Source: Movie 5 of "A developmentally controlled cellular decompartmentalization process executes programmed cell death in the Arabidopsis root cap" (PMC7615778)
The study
The authors use live imaging of fluorescent markers in Arabidopsis thaliana seedlings to follow what happens inside lateral root cap cells, which normally die as part of development where they reach the start of the root's elongation zone. They ask how cell compartments and membranes change during death and during the clearance of the corpse.

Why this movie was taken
It belongs to the part on the plasma membrane during and after death. It shows the root of a 4-day-old wild-type (Col-0) seedling, with no death-inducing treatment, expressing pPASPA3::ToIM, a double reporter: GFP in the cytosol (green) and RFP in the vacuole (magenta). Single merged panel; confocal maximum Z-projection, 20x objective on a vertically mounted microscope. Root growth was compensated by image registration, so empty black edges can appear. The printed clock (h:min:s) runs from 00:03:00 to 05:00:00, about 3 min per frame. No scale bar is visible in the frames supplied.

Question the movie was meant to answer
What happens to the fluorescent proteins and to the shape of root cap cells during death and in the hours afterwards, and where do the proteins end up?

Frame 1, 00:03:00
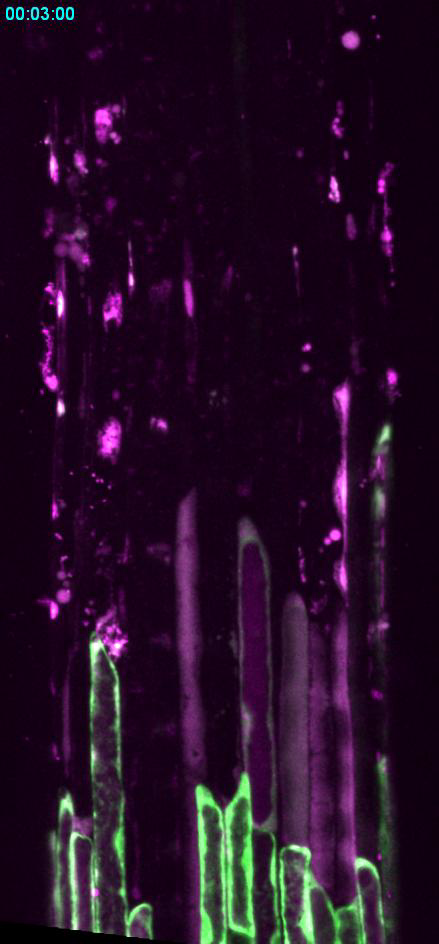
The lateral root cap sheathes the growing root tip, and its cells die in sequence as they reach the start of the elongation zone. The *PASPA3* promoter switches on in root cap cells preparing for this death, so ToIM marks the cells of interest. An intact tonoplast keeps cytosolic GFP apart from vacuolar RFP; once it fails, the two should mix. GFP also dims in acid, whereas RFP is generally more acid-tolerant, so fading GFP can mean acidification as well as protein loss.

This one frame already holds cells at several stages. Nearest the tip, living cells confine bright GFP to a thin cytoplasmic layer around a large, mostly dark vacuole. Just shootward, one long cell still has a distinct RFP-filled vacuole, but its cytoplasmic rim is pale, with weak GFP and apparently some RFP. The vacuole holds almost no GFP, so the tonoplast still confines the protein; the pale rim more likely means that the cytosol has already acidified in a cell at or near death. Neighbouring cells carry a diffuse RFP-dominated signal with no vacuole outline, as expected after compartments mix, yet they remain long and full-width. Farther shootward, RFP persists in shrunken strands and clumps, probably older corpses. The movie can now test whether the pale and mixed cells turn into such remnants, and how quickly.

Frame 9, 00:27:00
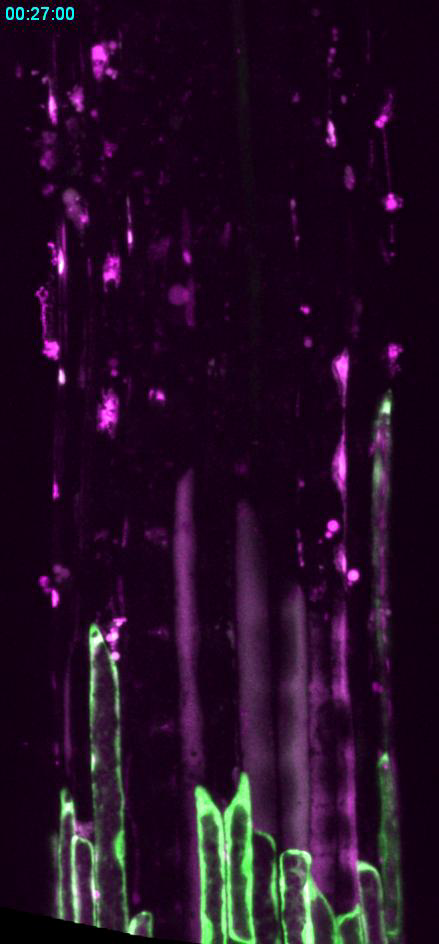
The tonoplast of the pale central cell collapses between 00:09 and 00:12. At 00:09 RFP still fills a sharply outlined vacuole inside the pale rim, with only a trace of GFP inside it; by 00:12 that boundary is gone and one diffuse signal fills the cell. This supports the earlier reading that it was close to death and that its uniform neighbours had already mixed. GFP was weak in the rim before the collapse, so its dimness is not simply a result of dilution. After mixing, GFP in the cell interior rises until about 00:21 and RFP rises more modestly, as cytosolic contents spread through the former vacuole.

The mixed cell stays long and nearly full-width to 00:27, as does its neighbour on the left, so losing the tonoplast does not immediately deflate the cell or release its proteins. The plasma membrane is probably still retaining them, though it is unlabelled here. The mixed neighbour on the right has begun to narrow, and its outline becomes scalloped by dark bays, perhaps where unlabelled neighbouring tissue presses into a corpse that has lost turgor.

Farther shootward, an older RFP-rich strand broke into segments by 00:24, and at 00:27 a rounded, paler RFP body sits beside it where the bright segment was. Probably the remnant extruded or swelled into a droplet; whether a membrane bounds it is unclear.

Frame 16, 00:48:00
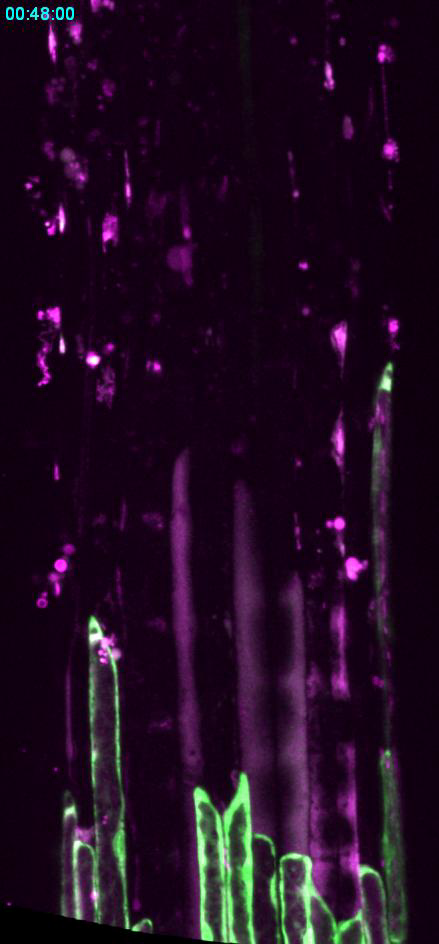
No further cell visibly dies in this interval, and the change is in the corpses. The central mixed cell and its left neighbour remain long and close to full width, so bulk protein is still retained. The right neighbour keeps narrowing, to roughly two thirds of its starting width by 00:48, with its contents drawn into a scalloped column along one side; compaction can therefore start well before any visible breach. In all three the tint shifts toward RFP as GFP falls faster than RFP, which fits continued acidification or preferential GFP loss rather than leakage, since a leak should dim both proteins.

Older corpses behave differently. At the root edge, a beaded RFP thread gathers into a clump by 00:33, then trails tipward from 00:36, so this remnant is loose and deformable. Nearby, a small RFP ring appears at 00:33; a compact bright body occupies that spot by 00:39 and rounds up by 00:45, while the adjacent clump dims. Material may have passed between them, but that is a guess. The rings and beads suggest protein held in or on vesiculated membrane.

The pale rounded body persists and enlarges slightly, favouring a bounded or gel-like deposit over freely diffusing protein. Beside the mixed cells, another RFP-rich corpse splits into separate segments.

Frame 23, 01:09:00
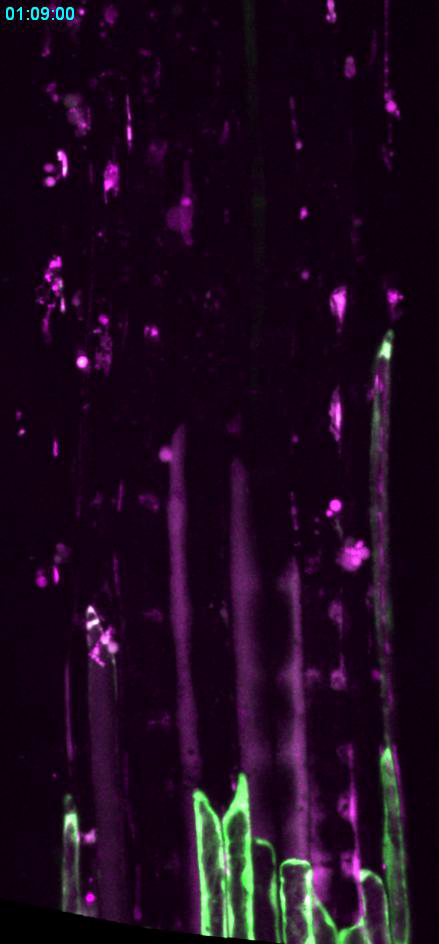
A second cell dies, the long root cap cell at the left flank, and its death shows two steps. Between 01:00 and 01:03 the GFP in its cytoplasmic rim falls to roughly a quarter, yet a pale rim still outlines an unmixed vacuole at 01:03 and 01:06. Only by 01:09 is that outline replaced by one diffuse, RFP-dominated fill. Cytosolic GFP is therefore lost at least 3 minutes before the compartments mix, so dilution into the vacuole cannot explain it. Rapid cytosolic acidification fits best, and the same study's pH sensor reports acidification in dying root cap cells; protein loss through the plasma membrane remains possible. The cell keeps its length and nearly its width at 01:09; a small neighbour loses its GFP outline at the same time, probably dying with it. Bright, mixed-signal clumps persist at the dead cell's shootward end.

By 01:06 a rounded RFP body appears beside the shootward end of the already mixed corpse to the left of the central one. It may be protein escaping through a local breach or bleb, though debris drifting in is possible. The segmented corpse on the other side thins into strands and nodes, and the right mixed neighbour is now a narrow column, so compaction follows mixing after a delay.

The loose edge remnant swings and re-gathers while its tipward end stays near the same bright spindle, so its earlier gathering and trailing were probably passive motion.

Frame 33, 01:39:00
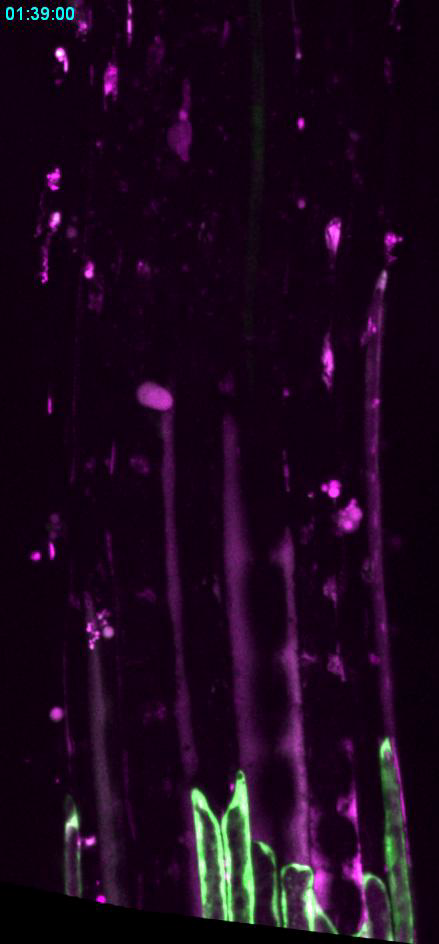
A third death begins in the long right-flank cell between 01:12 and 01:15: its GFP drops by more than half while RFP barely changes, leaving RFP-dominated signal along an unshortened cell. Here the vacuole outline is too narrow to time the mixing itself.

The left-flank corpse narrows within about 10 minutes of mixing and is about half its former width by 01:30. GFP and RFP both brighten at first, GFP more, so its tint turns greyer; from about 01:24 its total signal declines. Perhaps the interior becomes less acidic, partly unquenching GFP, as the plasma membrane becomes permeable and protein escapes; this movie cannot separate those effects.

The body beside the neighbouring mixed cell now looks like repeated extrusion, because the corpse loses signal as droplets grow. The first droplet pales by 01:15. A larger bright sphere appears at 01:24, then from 01:27 loses RFP and GFP together, down to about a tenth by 01:36, while a faint round ghost of similar size remains. It therefore probably leaked through a membrane that kept its shape, and did not burst. A still larger oval caps the same end at 01:39. Pressure from surrounding tissue may squeeze the contents through a local breach. At the far left edge, a thin old RFP strand gives way to a small sphere by 01:39. The central mixed cell still holds its signal, so the delay before deflation varies widely.

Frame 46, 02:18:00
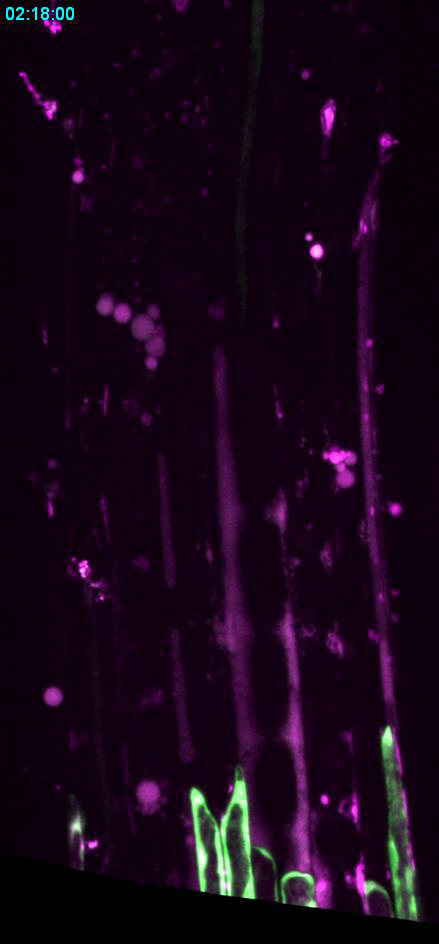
The breached corpse beside the central mixed cell now empties into a chain of RFP-rich droplets. By 01:51 a sphere has separated from its shootward end while others bud behind it. By 01:54 its column has broken, and by 02:00 the shootward piece has been replaced by about six spheres. These stay discrete and bright through 02:18, unlike the earlier droplet that faded to a ghost, so droplets from one corpse can differ in how well they hold protein. Stable, non-merging spheres suggest resealed plasma membrane around the contents, though a gel is possible. The two tipward segments hold their signal, as if pinched off from the breach. Another sphere forms near their tipward end by 02:12; its source is unclear.

The left-flank corpse behaves differently: still a visible column at 01:57, it fades along its length to near background by 02:18. GFP and RFP fall together with no droplet left at the site, which fits diffuse leakage or degradation and not mere acid quenching. An older spindle-shaped corpse rounds into a bright bead between 01:51 and 01:57.

The central and right-flank corpses still retain most of their protein, but from about 02:06 small beads gather at one flank of the central corpse and by 02:12 a bright bleb sits there, probably the first sign of a breach. No further living cell visibly collapses.

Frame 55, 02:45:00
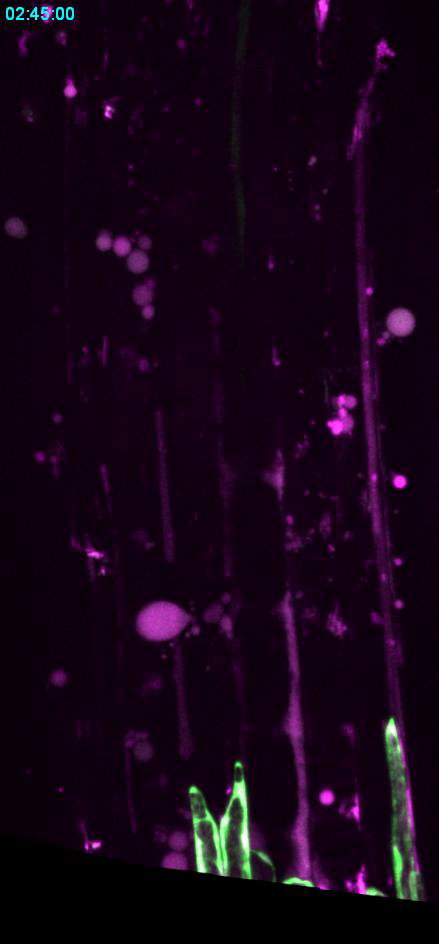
The central corpse finally empties, about two and a half hours after its tonoplast collapsed, and it does so in steps. The bleb at its flank enlarges first. Between 02:27 and 02:30 the corpse loses about a sixth of its signal as a bright oval and a sphere appear beside it; these have left that spot by 02:33, when a few pale spheres lie farther shootward, possibly the same bodies drifting. The remaining column is continuous until 02:42. By 02:45 more than half of that signal has gone in one interval, and a large RFP-rich teardrop lies beside the corpse. Its narrow end points back at the corpse through a trail of small droplets, so the protein was probably expelled through the breach at the bleb, not degraded in place. Internal pressure or squeezing by neighbouring cells could drive this.

Beside the right-flank corpse, a sphere appears by 02:33 and enlarges until 02:39, as if being filled; its source is unclear because that corpse keeps its column. The earlier droplet chain largely persists, favouring bounded or gel-like contents, while other spheres shift or vanish, so droplet stability varies. A small left-flank cell loses GFP between 02:36 and 02:39, probably another death.

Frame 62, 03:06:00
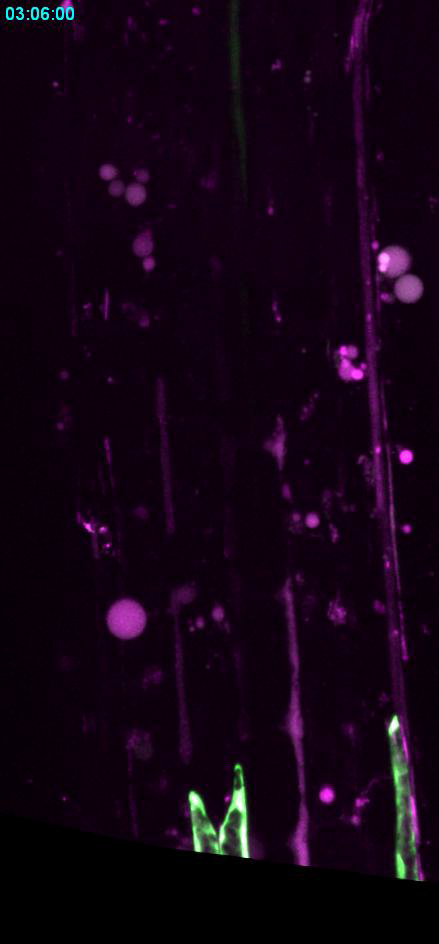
The expelled contents of the central corpse round up and stay together. The teardrop is a compact sphere by 02:48, stretches back toward the breach at 02:51, is still drawn out on that side at 02:54, and is a slightly larger sphere from 02:57 to 03:06. A second large pulse of extrusion is unlikely, because the corpse was already almost empty at 02:48 and hardly dims afterwards; a pull through a remaining tether, or drift during the z-stack, could have stretched the body. Recovery of a round shape indicates a deformable body under surface or membrane tension, and its lasting signal argues against immediate dilution. The emptied corpse does not refill.

Beside the right-flank corpse, a second large sphere appears between 02:48 and 02:51, then enlarges by 02:57 next to the earlier one. Smaller, brighter bodies overlap it; the projection cannot show whether they are inside. Both spheres persist, and the corpse keeps its long column, so their source remains unresolved.

An older clump rearranges around 03:00 without obviously losing signal, so it is probably several loosely attached bodies. The living cells still visible retain GFP rims; no new tonoplast collapse is evident.

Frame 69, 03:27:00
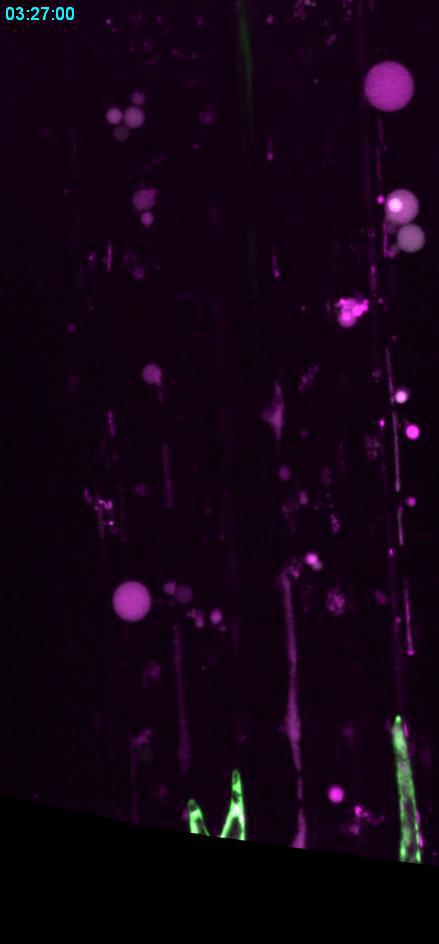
The right-flank corpse now empties, about two hours after its tonoplast collapsed. A bright RFP-rich sphere appears beside its shootward part between 03:09 and 03:12 and enlarges quickly to 03:15, then more slowly to 03:27, while the corpse's column fades to a faint trace. This reciprocal change makes transfer through a local breach the best explanation, with inflation over minutes rather than the abrupt expulsion of the central corpse. The sphere becomes somewhat paler as it grows, so water uptake may add to the swelling, probably within resealed membrane.

A retained segment in the droplet-shedding corpse also drains: between 03:15 and 03:21 its column shrinks and dims as a smaller sphere forms at its shootward end. Being pinched off thus delayed its release without preventing it.

The two earlier spheres persist; the bright bodies overlapping one become a single rounded body, probably by fusion. The expelled central contents also remain intact. No new tonoplast collapse is clear.

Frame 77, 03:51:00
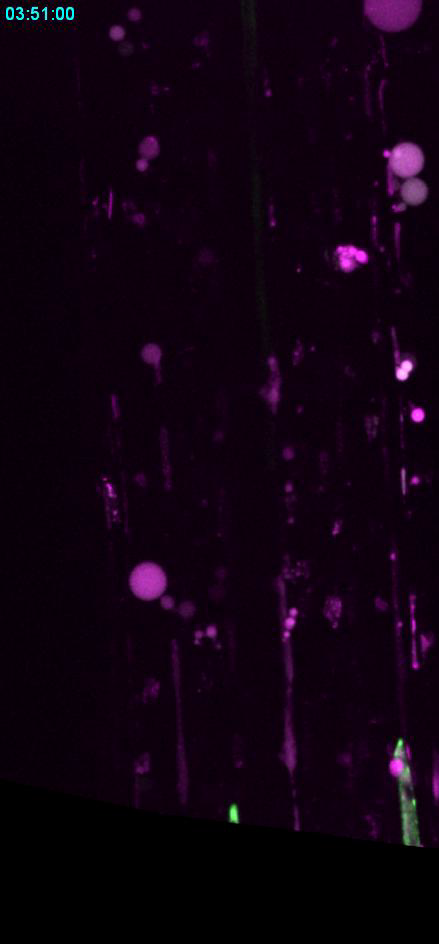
The extruded corpse contents now swell, rearrange or release their cargo as separate compartments. The sphere filled from the right-flank corpse gains about a third in volume between 03:27 and 03:42 while its RFP pales in proportion, so its total content stays nearly constant. Filling has therefore largely stopped, and osmotic water uptake behind a sealed membrane best explains the continued swelling; the expelled central sphere keeps its brightness meanwhile, so bleaching is not the cause. In the larger of the two older spheres beside that corpse's path, the bright body fades out between 03:39 and 03:48 while the sphere stays intact, so it was probably inside and released its protein there. A shootward droplet cluster rearranges between 03:36 and 03:39, and its members, including one pale GFP-tinted sphere, survive the move.

Thin corpses keep fragmenting: a right-flank strand loses its middle stretch as its end bead becomes a pair. Near the midline, beads appear along another corpse by 03:48 as its column dims, either local release or drifting beads.

A loose RFP droplet moves onto a living right-flank cell by 03:51. The cell still shows GFP, so overlap alone does not mean death. Other living cells leave the registered field.

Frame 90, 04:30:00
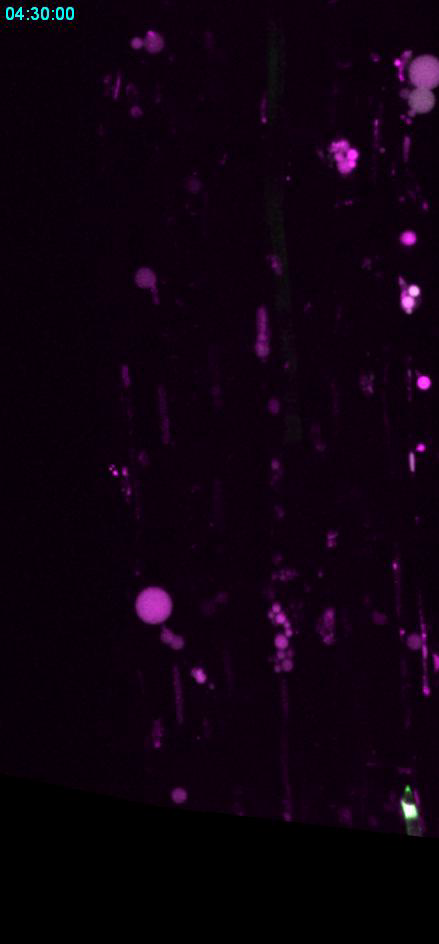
The midline corpse now empties into droplets, so the beads seen at 03:48 were local release and not drifting debris. A few droplets at its shootward end by 03:57 multiply into a cluster of roughly ten by 04:18, while most of its column fades by 04:09. The droplets stay separate to 04:30, again favouring resealed membrane around the protein.

A left-side corpse first loses length and splits; between 04:24 and 04:30 a sphere replaces its tipward segment, probably by rounding up or extrusion. The large older spheres still in view persist with little change.

At the right edge, a loose RFP droplet moves shootward, back tipward, then shootward again, so some released bodies are probably free on the root surface.

From 03:57, the nearby GFP-positive cell carries a compact patch bright in both reporters. Protoplast condensation or local mixing is possible, but its bright GFP does not match the earlier tonoplast collapses, so death is uncertain.

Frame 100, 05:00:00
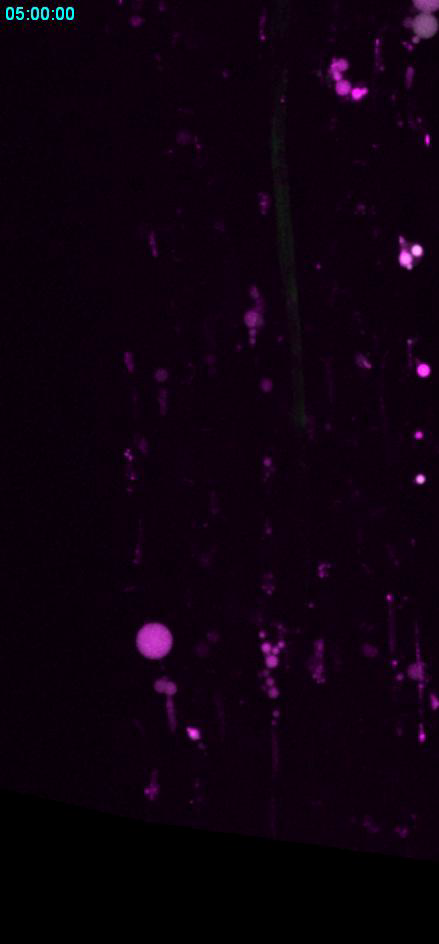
The remnants now change independently while the elongating root carries them apart. Shootward clusters drift shootward and tipward spheres drift tipward, widening their separation by roughly a quarter, so elongating tissue beneath probably stretches the corpse field and may help break up thin strands.

Corpse contents keep rounding up. A midline column becomes a body with a beaded tail by 04:45; a pale rod near the right edge contracts into a bead by 04:51; a left-flank column gains a sphere by 05:00. A pale left sphere fades in place from 04:48, leaving a faint round ghost at 04:51 that is almost gone by 04:54, so it probably leaked its protein over several minutes and did not burst at once. The largest sphere and midline droplets persist. The protein's fate therefore seems to depend on each compartment's integrity.

The tipmost GFP cell loses more than half of its peak GFP between 04:33 and 04:39 while its RFP hardly changes. This matches the first step in the left-flank cell's death, so it is probably dying, but it leaves view before mixing could be seen. A faint GFP strand persists shootward without breaking up. *PASPA3* is also active in xylem cells preparing for death (PMC10231456), so this may be deeper xylem.

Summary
Root cap cells approaching the elongation zone switch on *PASPA3* and then die one by one. ToIM shows death in two steps. Cytosolic GFP dims first: in the left-flank cell it falls to about a quarter at 01:00-01:03 while the vacuole stays outlined. Then the tonoplast fails and one diffuse, RFP-dominated signal fills the cell, at 01:06-01:09 there and at 00:09-00:12 in the central cell. The right-flank cell lost its GFP at 01:12-01:15. Early GFP loss fits cytosolic acidification, not dilution. Most corpses initially stayed long and wide, so bulk protein was still retained, probably by the plasma membrane.

Their later fates differed. The left-flank corpse narrowed within about 10 minutes of mixing and faded to near background by 02:18. The left neighbour of the central corpse released droplets from 01:06 and a chain from 01:51. The central corpse lost about a sixth of its signal at 02:27-02:30, then expelled a teardrop at 02:42-02:45; the right-flank corpse filled a sphere at 03:09-03:27. A midline corpse, already mixed at 00:03, narrowed early but broke into droplets only at about 03:50-04:18. Many droplets persisted and some faded, while the elongating root carried the remnants apart. By 05:00, mainly RFP-rich spheres, beads and strands remained.

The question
The movie answers this partly. It clearly shows GFP loss, then mixing, then narrowing, fragmentation or emptying minutes to hours later. Much RFP-rich protein ends up beside the corpses in droplets, best shown at 01:51-02:18, 02:42-02:48 and 03:09-03:27; other protein remains in shrinking strands. The sphere expelled by the central corpse lasts to 05:00.

Droplets that fade as round ghosts (01:27-01:36, 04:45-04:54) and the fading left-flank corpse suggest that some protein leaks out or is degraded. Final clearance is not resolved. The plasma membrane is unlabelled, so resealed membrane around droplets is inferred, and the projection cannot prove that they lie outside the root. GFP loss alone cannot distinguish quenching from proteolysis or leakage.

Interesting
Corpses retain their contents for very different times: narrowing began within about 10 minutes of mixing in one cell, but emptying took two hours or more in two others and nearly four in the midline corpse. Local breaches or mechanical load may set the delay. The difference is clear, the cause speculative. Tracking many corpses while slowing elongation or changing turgor would test it.

The right-flank droplet gains about a third in volume from 03:27 to 03:42 while paling in proportion, suggesting osmotic water uptake behind a sealed membrane after filling ended. I am fairly confident, although the estimate assumes a sphere. A plasma-membrane marker, impermeant dye and osmotic shifts would separate sealed vesicles from gels.

Neighbouring spheres differ in tint: at 03:27 the two older ones look relatively richer in GFP than the newly filled sphere. Their pH may differ, perhaps because some membranes admit less acidic medium. The tint difference is visible, but this explanation is uncertain; source-cell expression and proteolysis are alternatives. A ratiometric pH sensor, with medium pH changes, would test it.

